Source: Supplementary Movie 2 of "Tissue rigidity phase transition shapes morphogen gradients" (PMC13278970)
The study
The authors film early zebrafish embryos to ask whether signalling by Nodal, a secreted morphogen, and the physical state of the tissue are linked. They use mutants and light-controlled proteins.

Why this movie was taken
It compares five conditions at the blastoderm margin, in labelled panels left to right: wild type; MZoep (no Nodal co-receptor); MZlefty1/2 (no Lefty1/2, Nodal inhibitors); MZwnt11f2/slb (no Wnt11f2, a planar cell polarity ligand); and that mutant with Opto-RhoGEF, which blue light recruits to the membrane to raise cell contractility. Smad2–GFP (apparently magenta) enters nuclei when cells receive Nodal; dextran-647 (apparently white/grey) fills the fluid between cells. Authors' marks, where present: magenta arrowheads, Smad2-positive nuclei; open white arrowheads, open gaps; filled white, closed gaps; dashed line, Nodal signalling range. Live confocal imaging in the study was every 10–15 min, with Smad2 filmed from sphere stage for at least 3 h; no clock is visible in the two frames checked. Scale bar 25 µm.

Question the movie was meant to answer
Where and when is Smad2 nuclear in each condition, and what do the fluid spaces between cells look like over time?

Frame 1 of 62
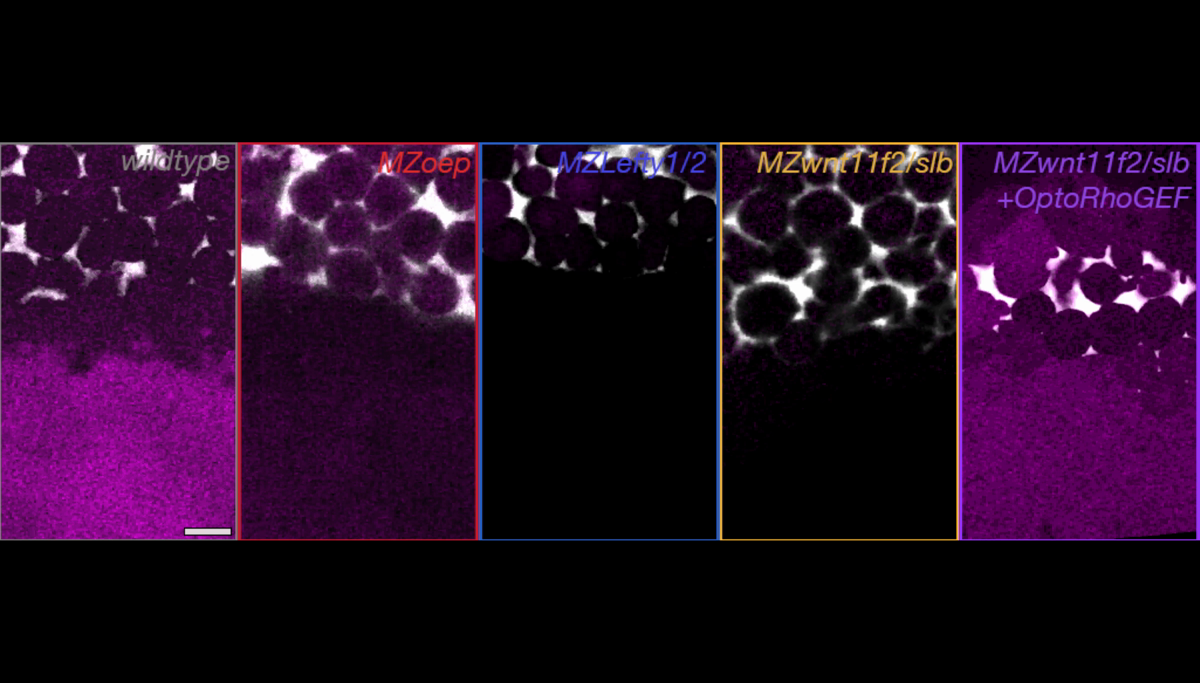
The blastoderm margin of each embryo is still a loose pile of rounded cells beside the yolk, with no clear Nodal response yet. Smad2–GFP is diffuse or dim in these cells, without distinct bright nuclei, and dextran fills open spaces where neighbours touch only over short contacts. MZlefty1/2 has narrower gaps, while MZoep and MZwnt11f2/slb cells are widely bathed in fluid, but one optical plane at possibly unmatched stages cannot establish a mutant difference. The broad signal over the wild-type and Opto-RhoGEF yolk is probably yolk autofluorescence or background, not a Nodal response; the dim wild-type band between cells and yolk is probably the yolk syncytial layer.

From other work, this layer and marginal cells secrete Nodal, which needs the co-receptor Oep to activate receptors that phosphorylate Smad2, letting it accumulate in nuclei and induce mesendoderm. Lefty normally limits the response. Adhesion and cortical contractility set how far cells spread on each other, and so whether fluid gaps stay open. Gaps could in turn affect how far Nodal travels or how cells receive it. The mutants vary signal reception, inhibition and Wnt11f2 input; Opto-RhoGEF asks whether contractility can compensate for Wnt11f2 loss. This frame serves as the baseline.

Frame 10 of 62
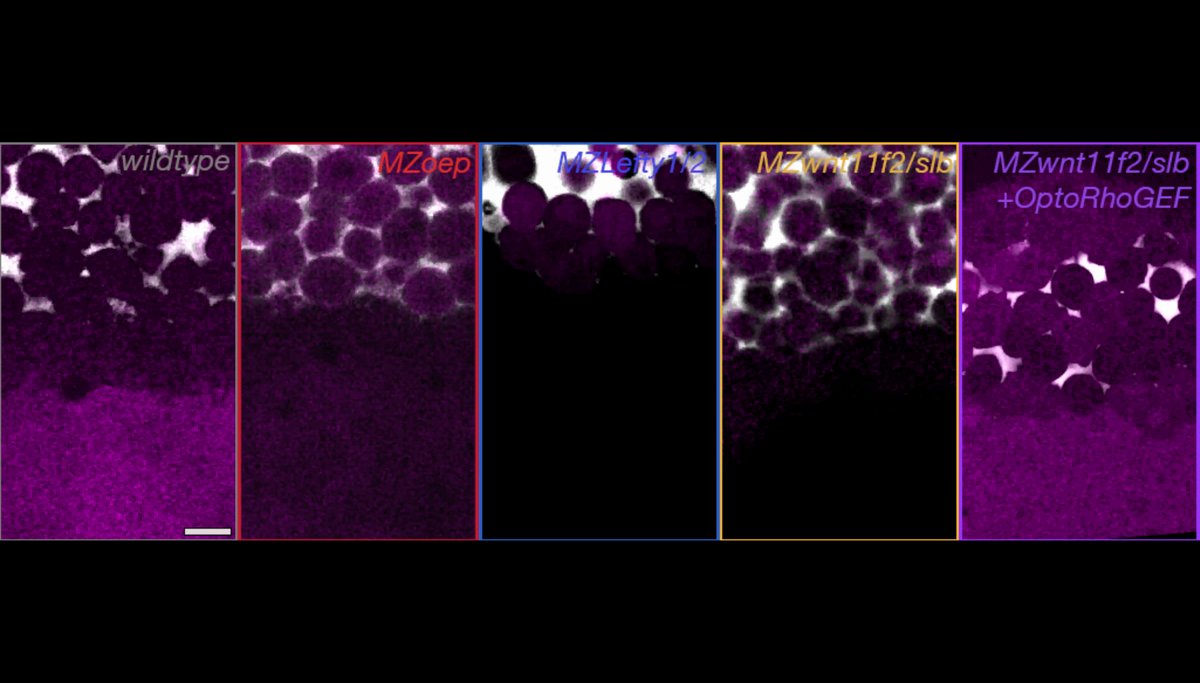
Marginal cells are still changing their contacts and sharing fluid, with no convincing nuclear Smad2 in any condition. In MZlefty1/2 the fluid spaces have reorganised most: the cells beside the yolk now abut with almost no dextran between them, while large pools have opened farther into the blastoderm. The narrow gaps noted there at the start were therefore not a lasting trait. Some of these cells look brighter throughout, which shows Smad2–GFP level or focus rather than a Nodal response.

Wild-type gaps shift and partly fragment near the yolk, but persist. MZoep spaces have narrowed, although dextran still outlines most of its rounded cells. MZwnt11f2/slb cells also remain bathed in fluid; smaller cells now occupy the place of a large marginal one, probably through division or movement through the plane. With Opto-RhoGEF, gaps shrank and then reopened, so there is no stable closure yet. Division rounding, shifting adhesion and fluid flow could all produce such reversible changes.

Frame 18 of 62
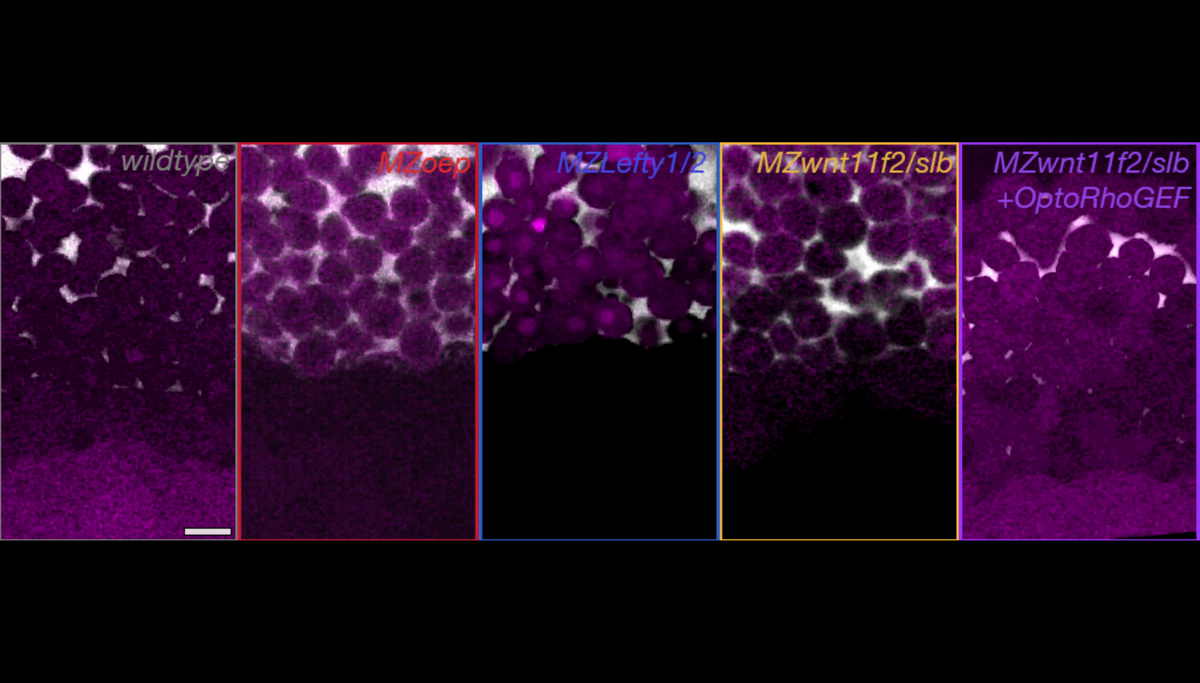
MZlefty1/2 cells are now responding to Nodal: Smad2–GFP, at first only faintly brighter in a nucleus or two near the yolk, now marks distinct nuclei there and several cell rows away. Without Lefty, ligand is probably free to activate more receptors farther out; fixed lefty1/2 mutants also show excess Smad2 activation by sphere stage (PMC5720593). The one small, very bright spot is not counted, since it could be a condensed or dying cell. MZoep cells brighten without distinct nuclei, as expected when the co-receptor is missing.

Wild-type cells next to the yolk have meanwhile packed together, leaving only slivers of dextran, with larger gaps farther out. One nucleus a few rows from the yolk has become faintly but steadily Smad2-positive, so Nodal reception is beginning there too, in far fewer cells. The Opto-RhoGEF margin has closed more sharply, probably because contractility and adhesion enlarge contacts and squeeze fluid away; one cell touching the yolk showed a bright nucleus, then lost it. MZwnt11f2/slb cells stay rounded around a large pool, without convincing nuclear Smad2. MZlefty1/2 cells respond while some marginal gaps remain, so complete closure is not required for signalling. All five margins have moved toward the yolk, probably doming and early epiboly. Some panels hold images across frames, so exact timing between conditions is uncertain.

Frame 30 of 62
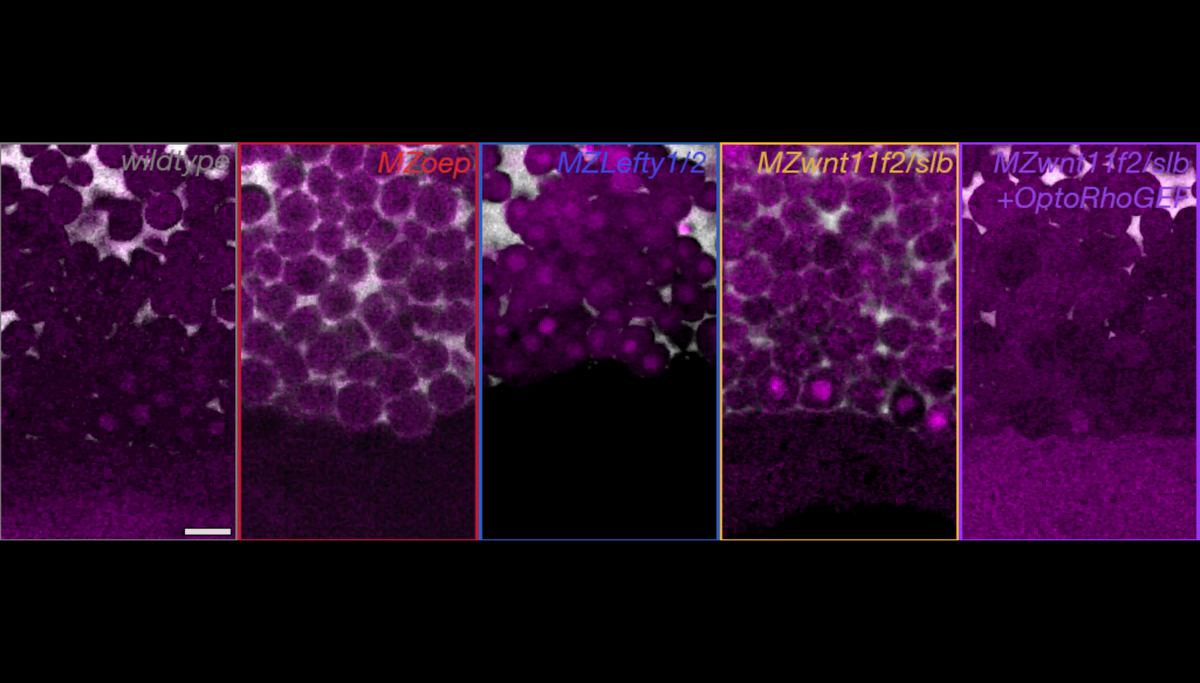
Nodal is now being received at the margin in every condition except MZoep, but over different distances. Wild-type cells show nuclear Smad2 in the first few rows beside the yolk. MZlefty1/2 cells respond many rows away, as expected if nothing restrains the ligand. In MZwnt11f2/slb, strong nuclear Smad2 is largely confined to the first row, so those cells are clearly competent to respond; this early band alone does not show whether Wnt11f2 loss alters how far the signal can spread. Opto-RhoGEF cells so far show only a faint marginal nucleus, against a high background. MZoep nuclei stay unmarked, supporting dependence on the co-receptor.

The wild-type packing noted earlier was not stable: gaps reopened near the yolk and a pool formed several rows out before the tissue closed again, leaving fluid mainly farther away. MZlefty1/2 tissue has compacted, while Opto-RhoGEF tissue stays closed beside the yolk with small isolated pockets farther in. The MZwnt11f2/slb pool has broken into a network around still-rounded cells, so nuclear Smad2 and open gaps coexist there. This timing does not show which causes which. Most panels stand still for much of this interval while arrowheads are shown.

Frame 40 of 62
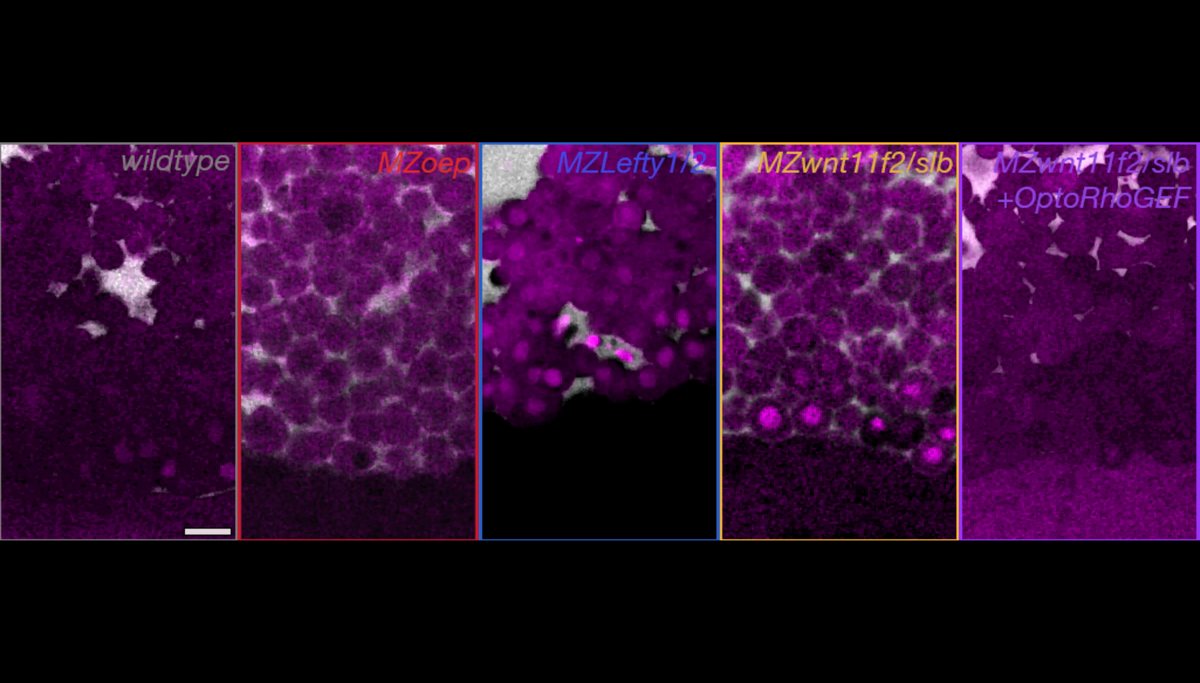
Tissue closure and the Nodal response now separate the conditions more clearly. Wild-type and Opto-RhoGEF cells near the yolk are tightly joined, with fluid left in one shrinking pool farther out or in slivers; the authors mark closed gaps in both, and in MZlefty1/2. Contractility, perhaps with adhesion, probably enlarges contacts and displaces fluid. MZwnt11f2/slb spaces narrow but stay connected and are marked open, in line with the low cell connectivity found at slb/wnt11f2 mutant margins in other work (PMC8055543). First-row nuclei there hold strong Smad2 and one farther in now responds, so the response is beginning to pass the first row.

MZoep tissue also compacts somewhat, its gaps falling from roughly 35% to 27% of the section, but a connected fluid network remains and is marked open, with unmarked nuclei. Lost reception thus goes with slower closure, though this does not prove cause. MZlefty1/2 cells keep Smad2-positive nuclei over many rows, but a cleft there has widened again; the intense spots inside it are probably dying cells or debris. Opto-RhoGEF marginal nuclei showed faint Smad2 but are again mostly indistinct.

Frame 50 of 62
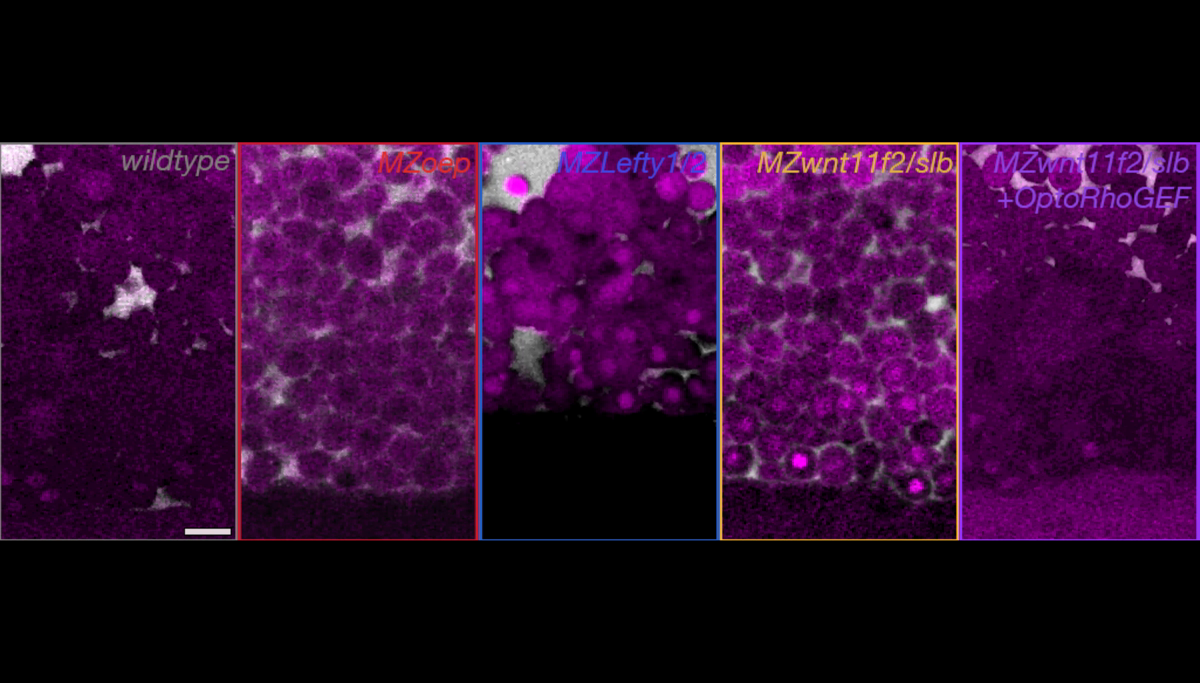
Nodal signalling has now spread well into the MZwnt11f2/slb blastoderm: Smad2 marks nuclei over about five rows, strongest beside the yolk and fainter farther in. The authors' range line lies about 75 µm from the yolk here, against about 35–40 µm in wild type and Opto-RhoGEF, if the one scale bar applies to all panels. Wnt11f2-mutant cells therefore respond farther out than wild type. They remain rounded amid connected fluid, which may let ligand travel farther: single Nodal molecules diffuse fast in cavities between cells and are slowed and bound where cells touch (PMC9569377).

Wild-type cells near the yolk stay mostly tightly joined, apart from one small pocket, and respond only within a short marginal band. Opto-RhoGEF tissue is also closed there, though its few nuclei are faint. Restoring contractility may therefore confine Nodal by closing its paths between cells, but reduced ligand or receptor activity could do the same.

MZlefty1/2 cells respond across nearly the whole tissue despite largely closed contacts, so Lefty loss can extend signalling without widespread gaps. MZoep stays open and unmarked, showing that fluid paths cannot replace the co-receptor. The tissues appear held still for most of this interval, so the spread cannot be timed precisely.

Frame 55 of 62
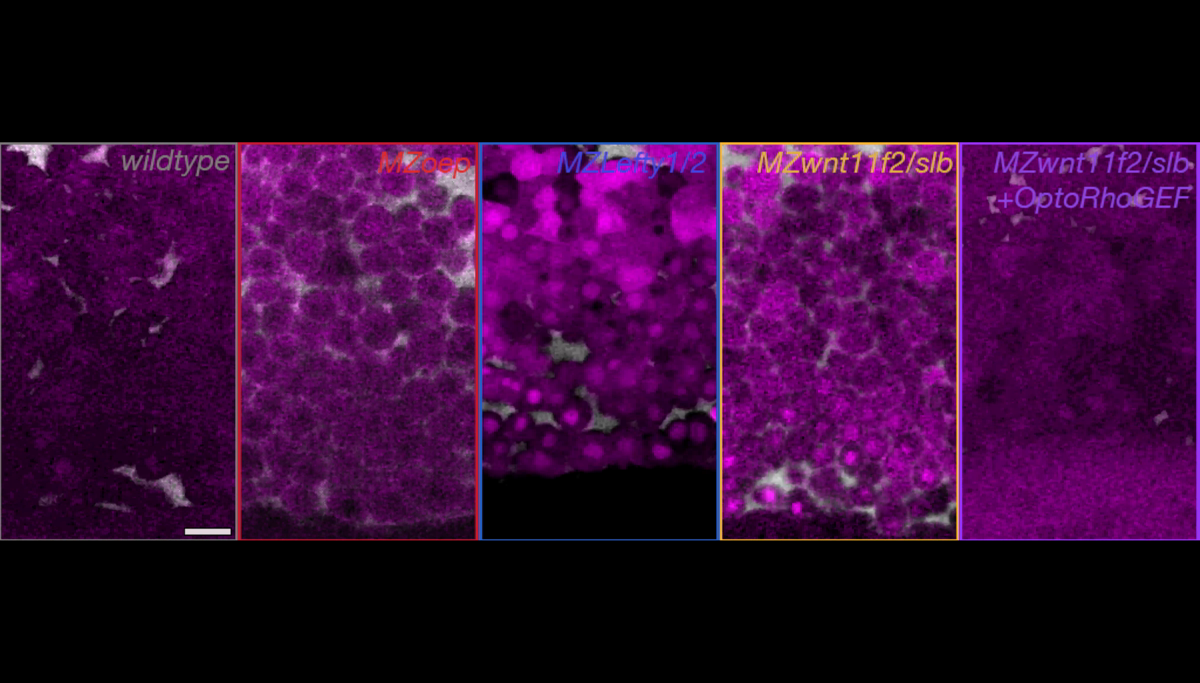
The contrast in Nodal range persists, but tissue closure is not a one-way switch. MZwnt11f2/slb cells keep nuclear Smad2 across several rows, strongest beside the yolk, where fluid has pooled again while spaces farther in narrow. Wild-type cells close most of the pool several rows out, yet a slit near the yolk widens into a pocket. Their marginal nuclei dwindle to about two faint ones, so this local gap brings no visible extension of signalling. Connected fluid paths may matter more than one isolated pocket. The study's first movie also shows fluid collecting between the deep cells and the yolk layer late on, so such pockets may be normal at this boundary.

MZoep cells pack more closely near the yolk, where gaps fall by more than half, still without marked nuclei; this part of the blastoderm can therefore close without detectable Nodal reception, although haze may hide thin gaps. MZlefty1/2 cells keep Smad2-positive nuclei over many rows while clefts reopen near the margin, which has moved yolkward, as in wild type, MZoep and MZwnt11f2/slb, probably by epiboly; uniformly bright cells farther away do not show signalling. Opto-RhoGEF tissue stays nearly closed with only a faint marginal row of nuclei, now fading, consistent with contractility confining Nodal, though high background limits this reading.

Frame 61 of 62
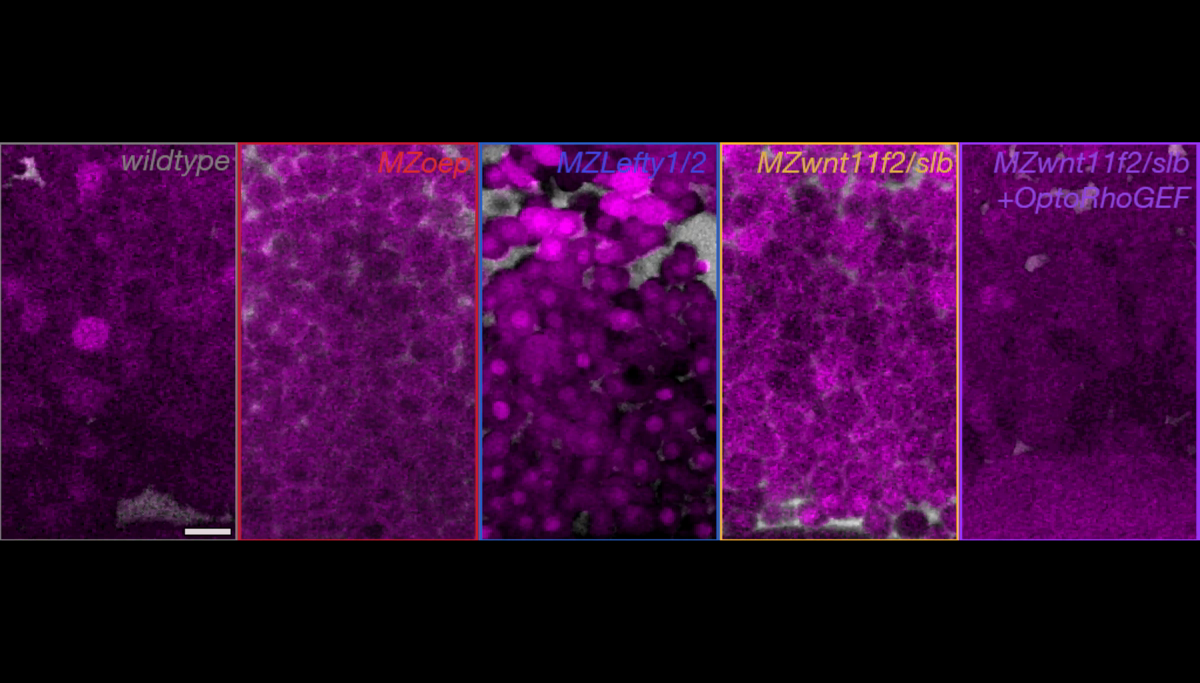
MZwnt11f2/slb spaces narrow over most of the tissue's depth while its Nodal response shrinks back toward the yolk. Marked nuclei several rows in fade into a rising background, leaving a marginal row of roughly four or five. The tissue does not seal: thin dextran films still outline most cells and fluid remains along the yolk, whereas wild-type and Opto-RhoGEF cells away from the margin show almost no dextran between them. Wnt11f2 loss therefore looks like incomplete closure. Narrowing paths could cut ligand supply, but Nodal output may also be declining, or the plane may have shifted.

MZoep cells close their gaps almost completely near the yolk, still without marked nuclei, so closure there can proceed without Oep-dependent reception; farther away cells stay rounded with fluid at their corners, though a large pool has shrunk. MZlefty1/2 cells keep Smad2-positive nuclei over many rows as the margin advances yolkward out of view, probably by epiboly. Their marginal clefts close, then large pools are seen again far from the yolk.

Wild-type tissue stays closed except for a growing marginal pocket; its one bright round cell is labelled throughout, perhaps in mitosis, so it is not evidence of signalling. Opto-RhoGEF tissue keeps only small slits beside the yolk, without clear Smad2-positive nuclei.

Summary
Nodal, known from other work to come from the yolk layer and margin (PMC8266389), sends Smad2 into the nuclei of cells that carry Oep. Meanwhile cells enlarge their contacts and displace the fluid between them, and the blastoderm advances over the yolk. No clock is visible and all panels freeze for long stretches (about frames 23–29, 34–39 and 44–50), so times are frame numbers and not even steps. At frame 1 all tissues have dextran-filled gaps and no clear nuclear Smad2. By frame 18, MZlefty1/2 cells respond several rows from the yolk and a single wild-type nucleus is faintly marked, while wild-type and Opto-RhoGEF cells near the yolk have packed together. By frame 30, wild-type cells respond in a few marginal rows and MZwnt11f2/slb cells mainly in the first. By frame 50, the MZwnt11f2/slb response reaches about five rows, roughly 75 µm, through tissue still threaded with fluid, whereas wild-type and Opto-RhoGEF tissues are mostly closed with ranges of about 35–40 µm. By frame 61, MZwnt11f2/slb gaps have narrowed to thin films and its nuclear Smad2 has shrunk back to the margin. MZoep tissue closes late near the yolk, without marked nuclei. Contractility probably confines Nodal by closing fluid paths, but this remains an inference.

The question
The movie answers partly. Nuclear Smad2 is short-range in wild type (clear at frames 21–50, first seen at 15, faint by 55), absent in MZoep throughout, broad in MZlefty1/2 (18–61), and in MZwnt11f2/slb first marginal, then broader, then marginal again (20–61). It is faint and marginal with Opto-RhoGEF (23–55, after one transient nucleus at 13–15). Fluid spaces close early near the yolk in wild type and Opto-RhoGEF, with local reopening. They narrow gradually in MZoep, closing near the yolk only after frame 50, and in MZwnt11f2/slb, which never seals fully; they repeatedly close and reopen in MZlefty1/2. Uncertain timing, differing backgrounds and a single plane from what appears to be one embryo per condition limit comparison. The movie shows association, not whether gaps control Nodal range.

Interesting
MZoep cells close their gaps near the yolk by frame 61 without detectable Nodal reception, while cells farther away keep fluid between them. A slower, Nodal-independent adhesion programme may exist. I am moderately sure of closure near the yolk, less so of its completeness, because haze may hide thin gaps. Measuring dextran volume in three dimensions, with and without reduced E-cadherin, would test this.

MZwnt11f2/slb nuclei several rows in lose Smad2 as their gaps narrow, leaving a marked marginal row. Narrowing paths could shorten the range, or Nodal output could decline. I am fairly sure of the retreat, though a shifted plane could add to it; the cause is a guess. Raising contractility only after the range has spread, while tracking nuclear Smad2, would separate these.

A wild-type pocket beside the yolk widens between frames 50 and 61 without a visible extension of signalling. Fluid collects at the same boundary in the study's first movie, so this may be normal. Connectivity of gaps, or a window of Nodal competence, may matter more than local openness. I am sure of the pocket, but unsure of the interpretation. Opening gaps locally at different stages while tracking tagged Nodal and nuclear Smad2 could separate these.

